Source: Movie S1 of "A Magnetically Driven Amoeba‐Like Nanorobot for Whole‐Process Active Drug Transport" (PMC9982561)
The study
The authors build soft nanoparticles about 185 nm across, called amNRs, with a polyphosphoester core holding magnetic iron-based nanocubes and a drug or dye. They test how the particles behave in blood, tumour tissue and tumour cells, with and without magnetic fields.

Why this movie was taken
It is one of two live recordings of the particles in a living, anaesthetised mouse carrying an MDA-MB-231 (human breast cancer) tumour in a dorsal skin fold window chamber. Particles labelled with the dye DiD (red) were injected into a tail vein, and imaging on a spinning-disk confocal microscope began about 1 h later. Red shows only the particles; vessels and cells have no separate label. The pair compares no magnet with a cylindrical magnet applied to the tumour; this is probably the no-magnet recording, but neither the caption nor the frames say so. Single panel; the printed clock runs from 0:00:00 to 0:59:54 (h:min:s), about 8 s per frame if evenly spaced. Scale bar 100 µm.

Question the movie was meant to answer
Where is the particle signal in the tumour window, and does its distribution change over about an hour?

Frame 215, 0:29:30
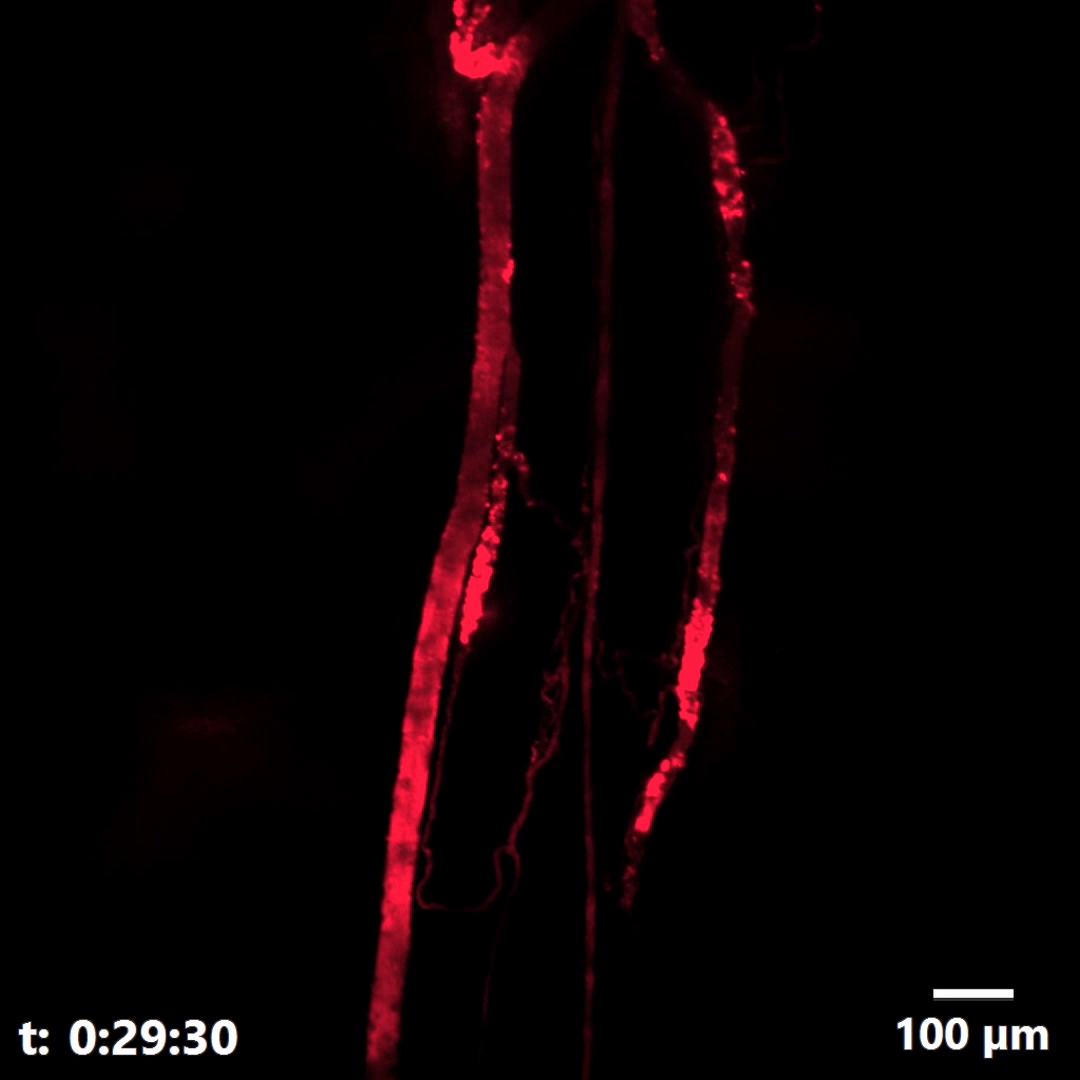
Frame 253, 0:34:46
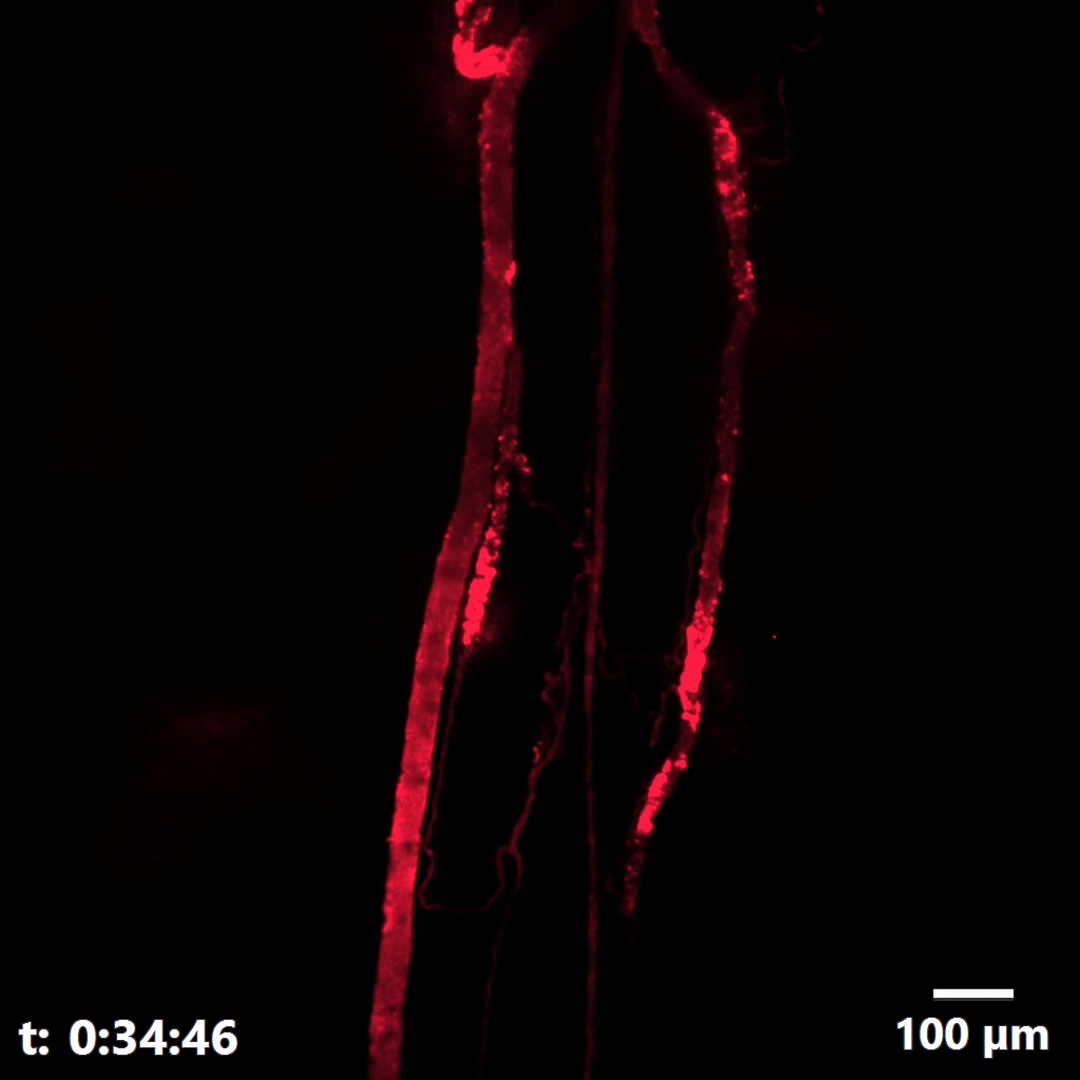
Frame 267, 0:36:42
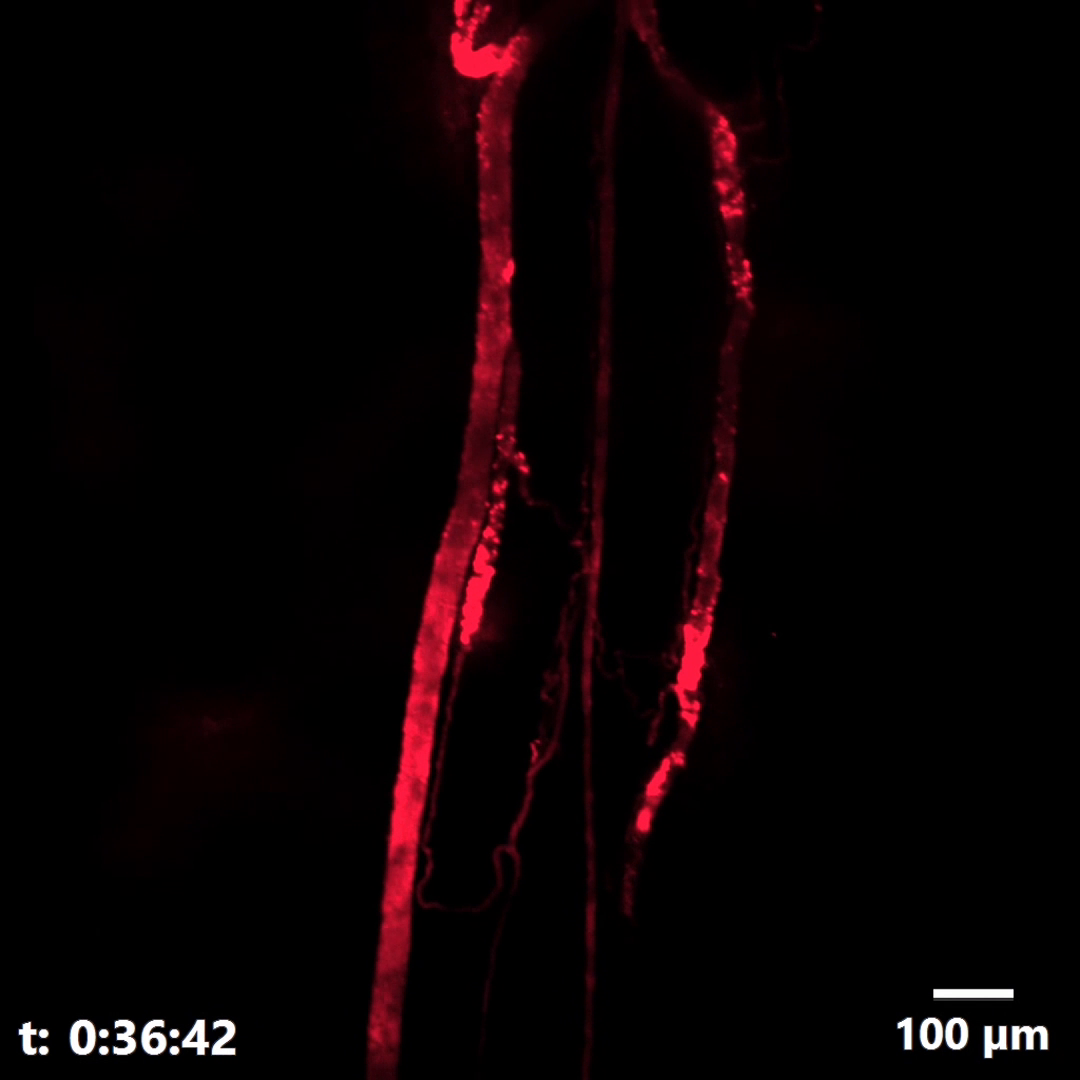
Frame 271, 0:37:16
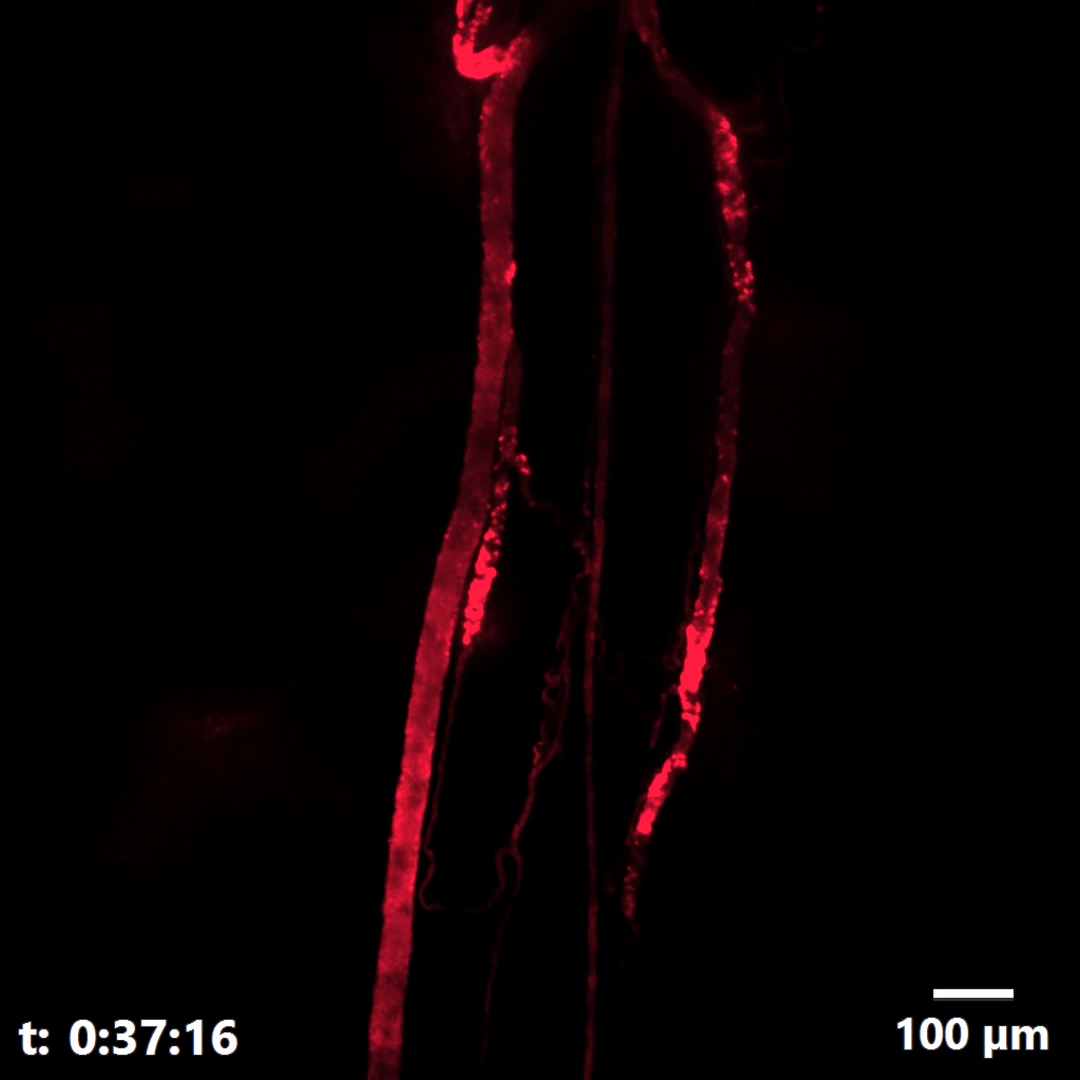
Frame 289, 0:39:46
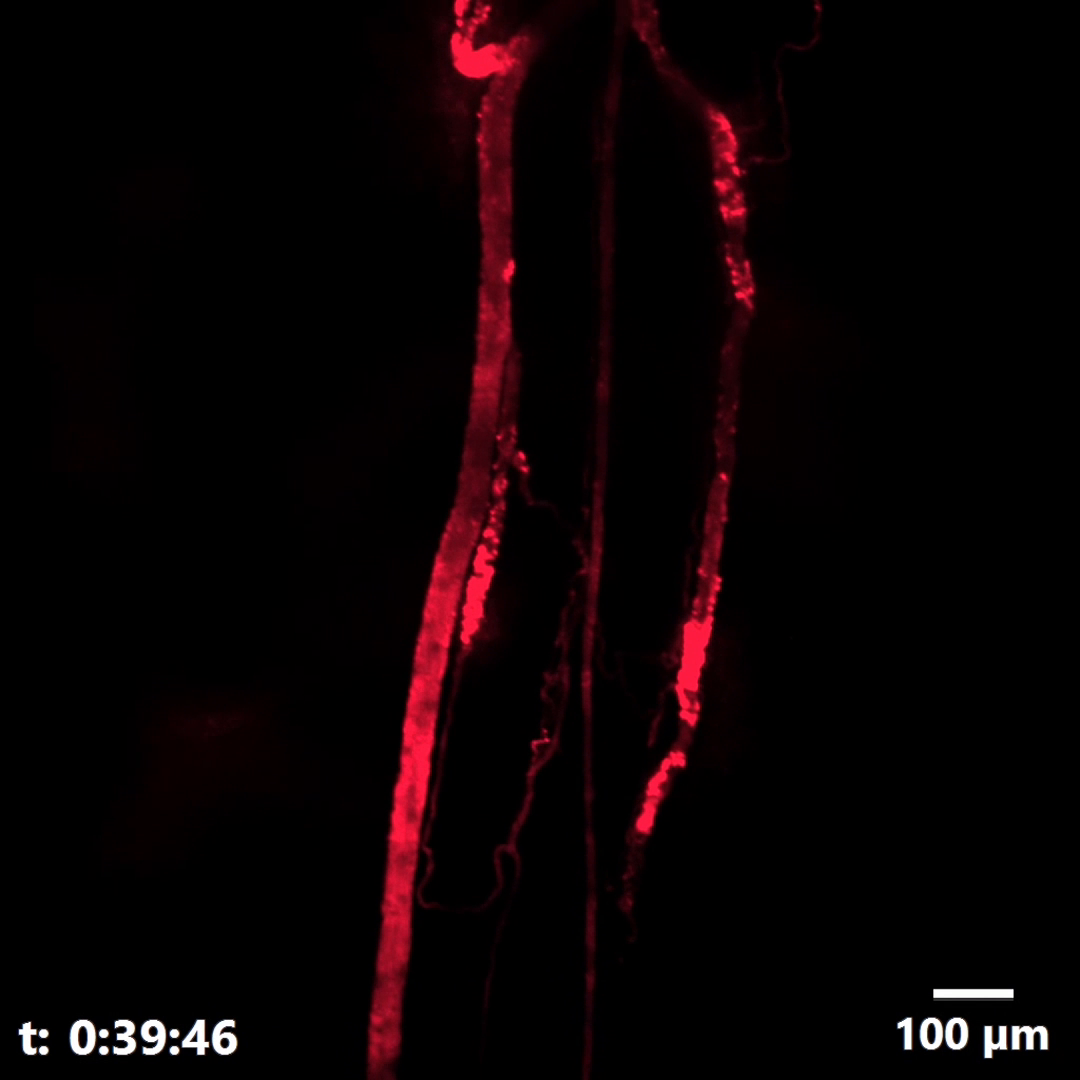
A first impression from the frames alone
Transient local glow with a sideways bright bulge at the side channel: possible short-lived wall leak or cell exit. Frames: at 0:27:08 the tissue beside this end is dark. By 0:28:56 a soft glow lies on one side of it. At 0:32:24 a bright bulge projects sideways from the lowest grains, and at 0:34:04 small specks lie in a broader glow. The glow then weakens and is hardly visible by 0:50:36, although the grains beside it stay bright or become fuller. Out-of-focus light from those grains should last as long as they do, so blur alone fits poorly. Established: brief, local openings of tumour vessel walls (dynamic vents or vascular bursts) have been reported in other tumours, with nanoparticles erupting and then dispersing over minutes. Inference: this could be a small burst of that kind, or a particle-laden phagocyte crossing the wall. My notes treated it mainly as blur, which may undersell it.

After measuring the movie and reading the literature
Particles burst from one packed tumour vessel
In the one no-magnet recording, drug-carrier signal suddenly appeared outside one cell-packed small vessel in two steps about five minutes apart, then spread and partly faded, although the paper says it stayed inside the vessels; what opened the way out is untested.

The claim rests on one event site, in two steps, in one movie. No vessel-wall label, z-stack, cell label or low-light control exists, so a wall opening and its cause are untested.

What is seen is clear. Figure 3j identifies this as the no-magnet recording. Tissue beside a narrow, cell-packed side channel is dark in 195 of 196 frames, then glows in all 238 frames from 0:27:00. The glow lies on the tissue side, climbs to about 30 grey levels in under three minutes and moves outward by about 40 um. At 0:32:24 a saturated protrusion about 16 um long juts out just below; three frames later it is a broader, dimmer patch with specks. The outside signal peaks near frame 250, then falls by about half while its profile widens. The reader's 'hardly visible' holds only at normal gain.

Focus needed an all-frame test, and part of it went against me. Single blurred frames raise the glow, and sharpness jumps exactly when the protrusion appears. I therefore claim only that it is new within about 25 s: the sharp frame 233 lacks it. But blur does not make the event. Of earlier frames with matching focus, 0 of 136 by one measure and 1 of 170 by another show the glow. Glow and grain brightness rise together during the event, then part: the grains stay full as the glow fades. An object moving out of plane remains possible.

The best reading is local escape of particles or dye, with dispersal. A burst-type wall opening is about an even bet as mechanism. A cell crossing the wall, a burst packed cell or light damage could contribute. I first thought channel filling triggered the leak; 13 of 195 earlier frames were equally full without a sustained glow, so filling is not sufficient.

The paper says signal without a magnet was confined to vessels at 60 min, and its panels do not mark this event. This is one local exception; slower haloes grow elsewhere. It is tiny beside the magnet movie's flood, so the main contrast stands. The magnet movie showed no matching burst in sampled frames, a weak test.

The nearest paper opened, PMC10674452, already reports spontaneous local leakage of DiD-labelled and magnetic carriers. Vascular-burst papers I recall could not be opened. What may be new is only the two-step time course at one packed channel.

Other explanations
(1) A labelled phagocyte crosses the wall with leakage behind it: about 20%. For: cell-sized protrusion and specks; neutrophil-led DiD-liposome microleakage is published (PMC10674452). Against: first glow is diffuse with no visible leading cell, and the protrusion breaks up. Could be step 2 alone.
(2) Lysis of a packed cell at or outside the wall: about 10%. Fits step 2; fits the sustained first step less well.
(3) Imaging-induced damage as cause of a real breach: not separable; perhaps a quarter of the breach probability. Photosensitiser treatment makes skin-fold vessels leak (PMC7019176), but with purpose-made photosensitisers. No low-light control found in the passages read.
(4) A bright object moving just above or below the plane, or blur: about 12% (raised). Blur inflates the glow and a sharpness jump coincides with frame 236. Does not explain dark matched-focus frames, gradual spread or break-up. No z-stack.
(5) Codec, clipping or display artefact: about 2%.
These overlap, so they need not sum to 100%. Slow passive leak fits the gradual haloes elsewhere better than this onset.

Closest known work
Nearest opened: PMC10674452 (by keyword). In 4T1 tumours, DiD liposomes and magnetite particles leave by spontaneous macroleakages and by microleakages, some neutrophil-led. Same: local escape of DiD-labelled or magnetic carriers without a reported magnet in the passages read. Different: other tumour and particles; no two-step eruption described in those passages. What is left as new is only the two-step time course at one packed channel, and that it occurs in a recording described as confined.
Vascular bursts / dynamic vents (Matsumoto et al. 2016 and a later paper on cells): from memory, not found, NOT read; they may already contain this time course.
PMC9784116 (opened) and PMC9268820 (opened): no burst passage found. PMC7019176 (opened): leakage after photodynamic treatment. PMC5472756 (abstract only): magnet plus internalised iron oxide opens junctions; no magnet here.

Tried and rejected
Filling as the trigger: weakened (13 of 195 earlier frames equally full; frame 1, width 14.4, is also the only earlier frame with glow >2). One-frame onset of the protrusion: narrowed to about 25 s, because frame 235 is blurred. My earlier statement that focus does not step at frame 236 was wrong: it rested on sampled frames, and the all-frame test shows a step. Drift and duplicate frames do not explain the event. Channel stasis: inconclusive; high-passed similarity over 10 frames is 0.82 against 0.60 in the main vessel, inflated by saturation. Automated search in Movie 2 was uninformative (514 detections during shifts and flood). No diffusion coefficient: front is clipped.

